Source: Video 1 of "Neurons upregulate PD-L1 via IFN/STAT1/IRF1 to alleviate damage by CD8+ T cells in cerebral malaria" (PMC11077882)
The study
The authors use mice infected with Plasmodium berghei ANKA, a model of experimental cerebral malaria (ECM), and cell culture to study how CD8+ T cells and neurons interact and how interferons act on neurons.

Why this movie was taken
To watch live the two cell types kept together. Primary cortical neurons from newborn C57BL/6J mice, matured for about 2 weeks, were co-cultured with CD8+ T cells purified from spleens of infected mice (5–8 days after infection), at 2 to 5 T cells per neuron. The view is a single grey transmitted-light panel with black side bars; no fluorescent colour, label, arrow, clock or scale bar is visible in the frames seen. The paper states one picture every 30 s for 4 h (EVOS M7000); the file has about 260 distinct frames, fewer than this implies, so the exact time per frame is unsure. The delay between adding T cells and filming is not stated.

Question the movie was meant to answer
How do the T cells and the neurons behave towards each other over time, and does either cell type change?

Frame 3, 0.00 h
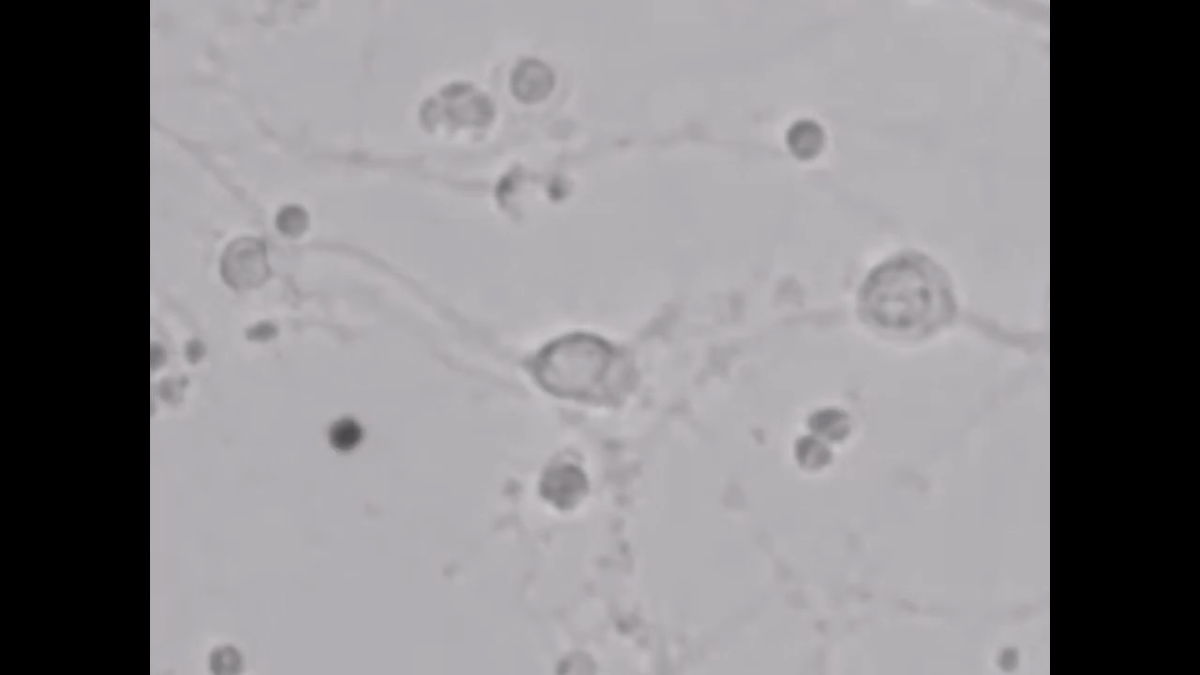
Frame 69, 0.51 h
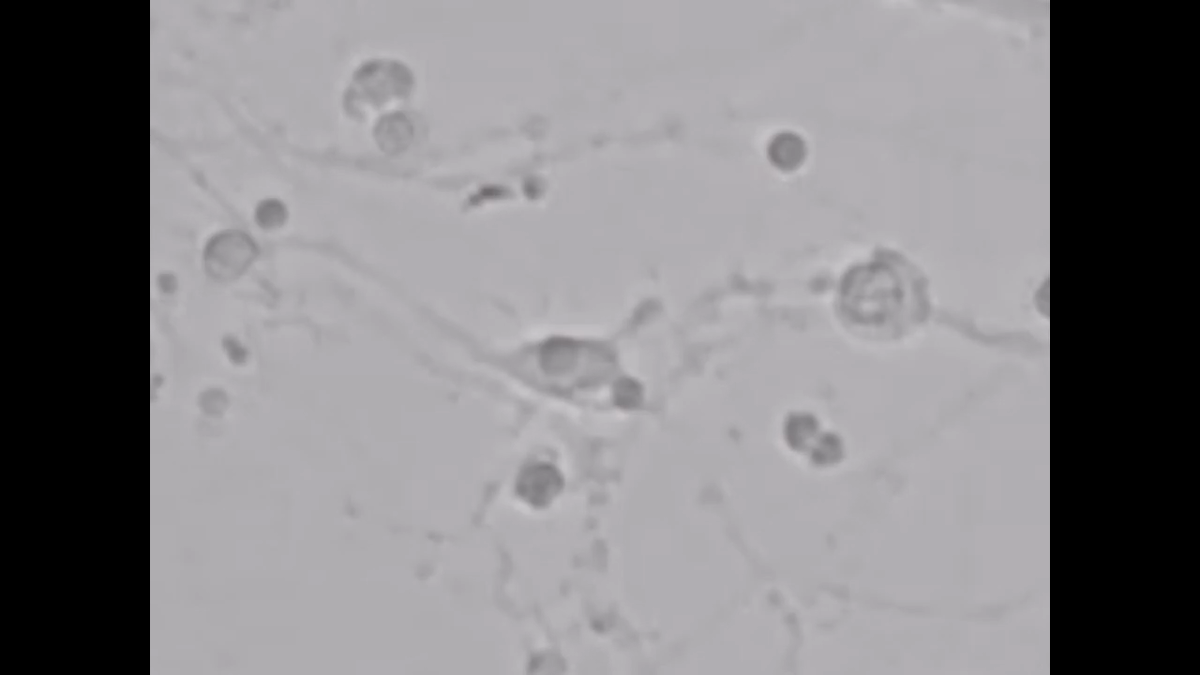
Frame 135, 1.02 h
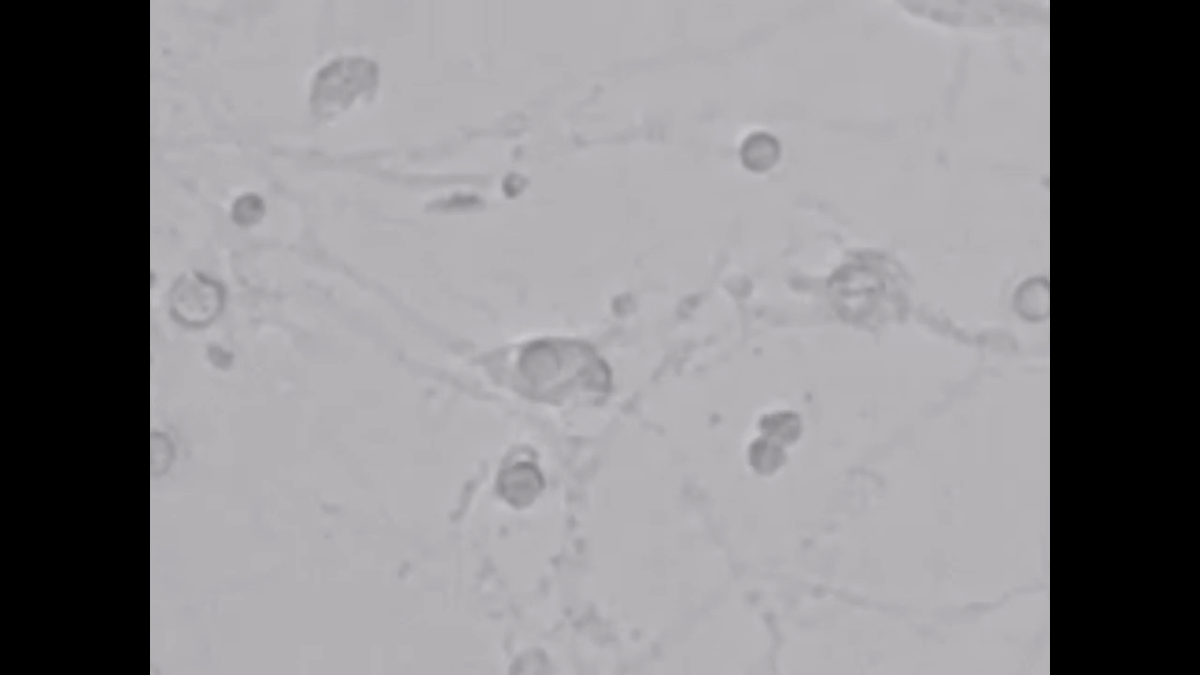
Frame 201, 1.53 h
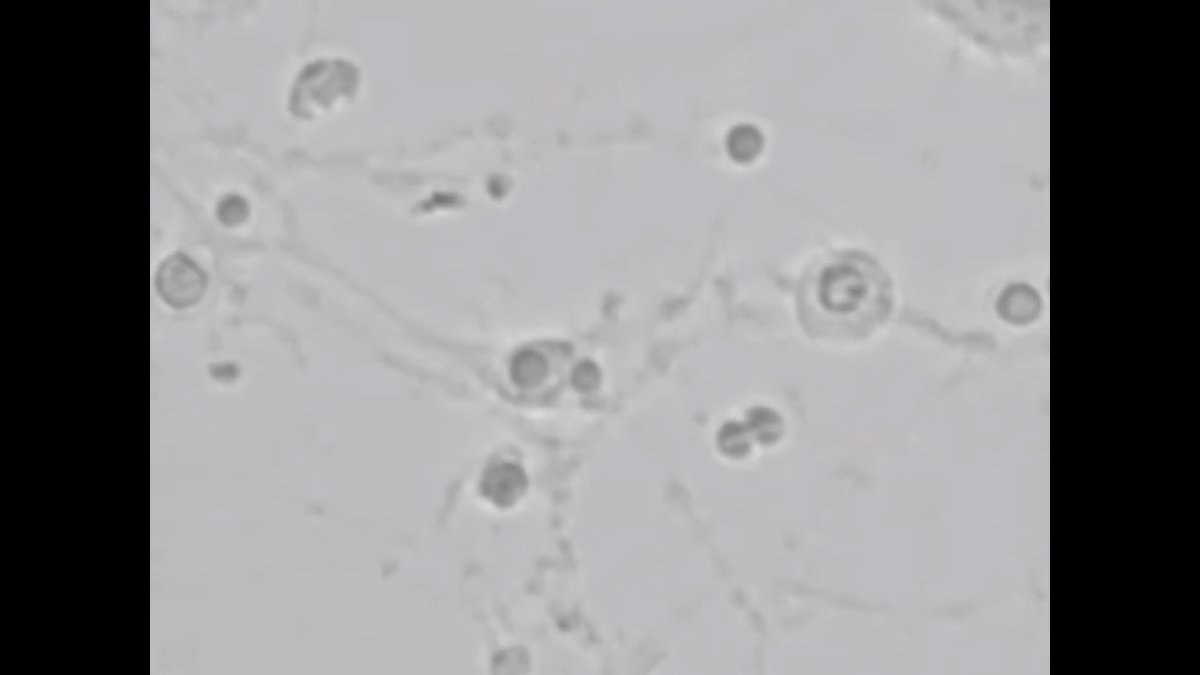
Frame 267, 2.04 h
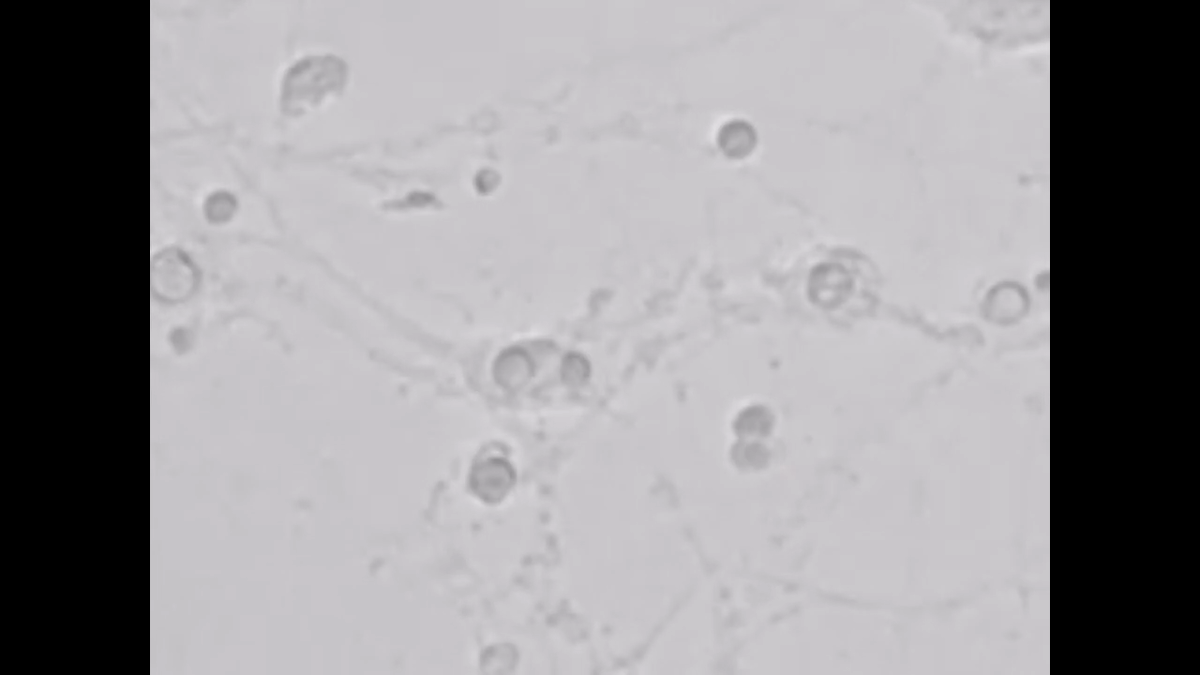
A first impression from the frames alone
The two neurons' nuclei may shrink one after the other, the central one first and the second about an hour later. Frames: at 0.00-0.11 h the central neuron has a large pale oval nucleus-like area. By 0.46 h, with neighbouring round cells about equally dark, it has a clearly smaller dark disc, roughly a third to two fifths narrower by eye, which then stays that size. Firm T-cell contact comes only at about 0.5 h. The second neuron's nucleus-like area narrows later, from about 1.0 to 1.5 h, and does not recover. Established: nuclear shrinkage is an early feature of excitotoxic and apoptotic neuronal injury. Inference: injury or a stress signal could reach the neurons in sequence, through a connecting neurite or a soluble factor, with the first step before contact. Main doubt: focus changes between 0.11 and 0.46 h and hides the central transition.

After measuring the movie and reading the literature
Two neurons' nuclei collapse at different times
In one film of mouse neurons kept with killer T cells from malaria-infected mice, the nuclei of both measured neurons collapsed to about a third of their outlined area, one around the time a T cell settled beside it and the other about forty minutes later by the film's nominal clock; what caused either collapse was not tested.

What could not be tested comes first. There is no film without T cells, no nuclear dye and no proof that the two neurons are connected. The cause of the collapse is therefore open, and the order rests on one pair in one film.

What is seen is firm. The first reader feared that focus, rather than biology, changed the nuclei. Two of two measured round cells in the same frames stay at 37.8 and 46.2 pixels at matched focus, within about 1%. Meanwhile two of two measured neuronal nuclei shrink. The second neuron's goes from 71 to 43 pixels, about 63% of its outlined area, without recovery. Its inner marks persist and draw together, so it is one nucleus condensing. The central neuron goes from a pale oval of at most about 72 pixels to a disc of 41-43 by frame 57 at nearly equal focus. Under similar defocus, no small ring is seen at frames 21-29 but one is clear at 109-125.

Two measurements cut against the original story. The second nucleus loses 11% of its diameter by frame 99, so its decline overlaps or closely follows the central collapse and only its fast phase (from about frame 120) comes later. And the T cell is beside the central soma from frame 18, while the collapse lies somewhere in 17-57, partly hidden by a focus change. Visible touch comes at about 60-66. So the small disc precedes visible touch, but not the T cell's arrival, and a fine process could have bridged a gap of a few pixels.

Apoptotic cortical nuclei are known to shrink to about 0.3 of their size within half an hour, so the central event is ordinary in size and speed. No T cell was seen on the second neuron's soma in the frames sampled, though a round cell lies near its distal neurite. The authors state that T-cell supernatant harms neurons. I infer two asynchronous deaths in a shared damaging setting, perhaps with local help from the T cell. Direct killing of the central neuron remains a serious rival. Spread between the neurons is possible but weakly supported.

The two sister films show no such collapse, 0 of 2, mostly by eye; the automatic outlines in Video 3 failed.

The paper says that in this film T cells adhered and then caused death. Fig. 2 shows no nuclear sizes, and no passage found mentions the second neuron. What is left is one timed example of a known kind, which makes 'contact, then death' less secure for this cell.

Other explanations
1. Direct T-cell killing of the central neuron, with N2 dying independently: about 25%. For: the T cell arrives at frames 17-18, the collapse lies in 17-57, and the T cell later flattens on the soma; the authors read it this way. Against: the small disc is visible by 57, before visible touch at about 60-66, but a fine process or release across a few pixels cannot be excluded. A larger round cell sits near N2's right-hand neurite from about frame 50, so neurite contact with N2 is not excluded either.

2. Signal spreading from the central neuron to N2 (neurite or glutamate): about 8%. For: order, proximity, and known neurite beading with glutamate. Against: N2's slow decline overlaps the central collapse or follows it closely; 1 of 1 pair, connection not shown.

3. Phototoxicity or culture failure unrelated to T cells: about 10%. For: no T-cell-free film; beads already present at the start. Against: no collapse seen in the two sister films, though their exposure and timing may differ.

4. Focus or display artefact: under 2%. Rejected by matched focus and stable reference cells.

Excitotoxicity, apoptosis, ferroptosis and late necrosis cannot be separated without dyes.

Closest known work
Nearest opened: PMC9359995. Live cortical neuron nuclei fall to about 0.26-0.29 of size within about 30 min in apoptosis; necrotic-like ones swell, then reach 0.51. Same kind and size of change; no T cells. What is left as new is only one timed example in a T-cell co-culture: 2 neurons, one order.
PMC11077882 (source, opened): same film, death stated, nuclei not measured in passages found.
PMC9208218 (opened): ECM CD8+ T cells damage co-cultured neurons, ferroptosis; no nuclear time course in passages read.
PMC3853237 (opened): collateral and excitotoxic neuron death from CD8+ T cells; glutamate causes neurite beading; no sequential nuclei in passages read.
PMC9960285 (opened): live CD8+ T cells dwelling on cortical neurons; no nuclear shrinkage in passages read.
PMC8100528 (opened): human CD8+ T cells on neurons; neuron death not observed in 2 h.
PMC6072786, PMC4193981 (search openings only): trans-synaptic degeneration in microfluidic networks.

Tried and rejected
Focus as the cause: rejected by matched focus and stable reference cells. Oval and disc being one unchanged nucleus at two focal levels: rejected for N2 (inner marks persist), unlikely for the central neuron (small ring at 109-125 but not at 21-29 under similar defocus). Clean sequence with N2 unchanged until about 1 h: rejected. Shrinkage wholly before T-cell arrival: not supported, since the T cell is beside the soma from frame 18. Discarded measurements: central outlines at 19-51 and leaking ones after about 280; all Video 3 outlines. Not run: a frame-by-frame check of N2 for T-cell contact, a measured bead count, nuclear outlines in Video 2.

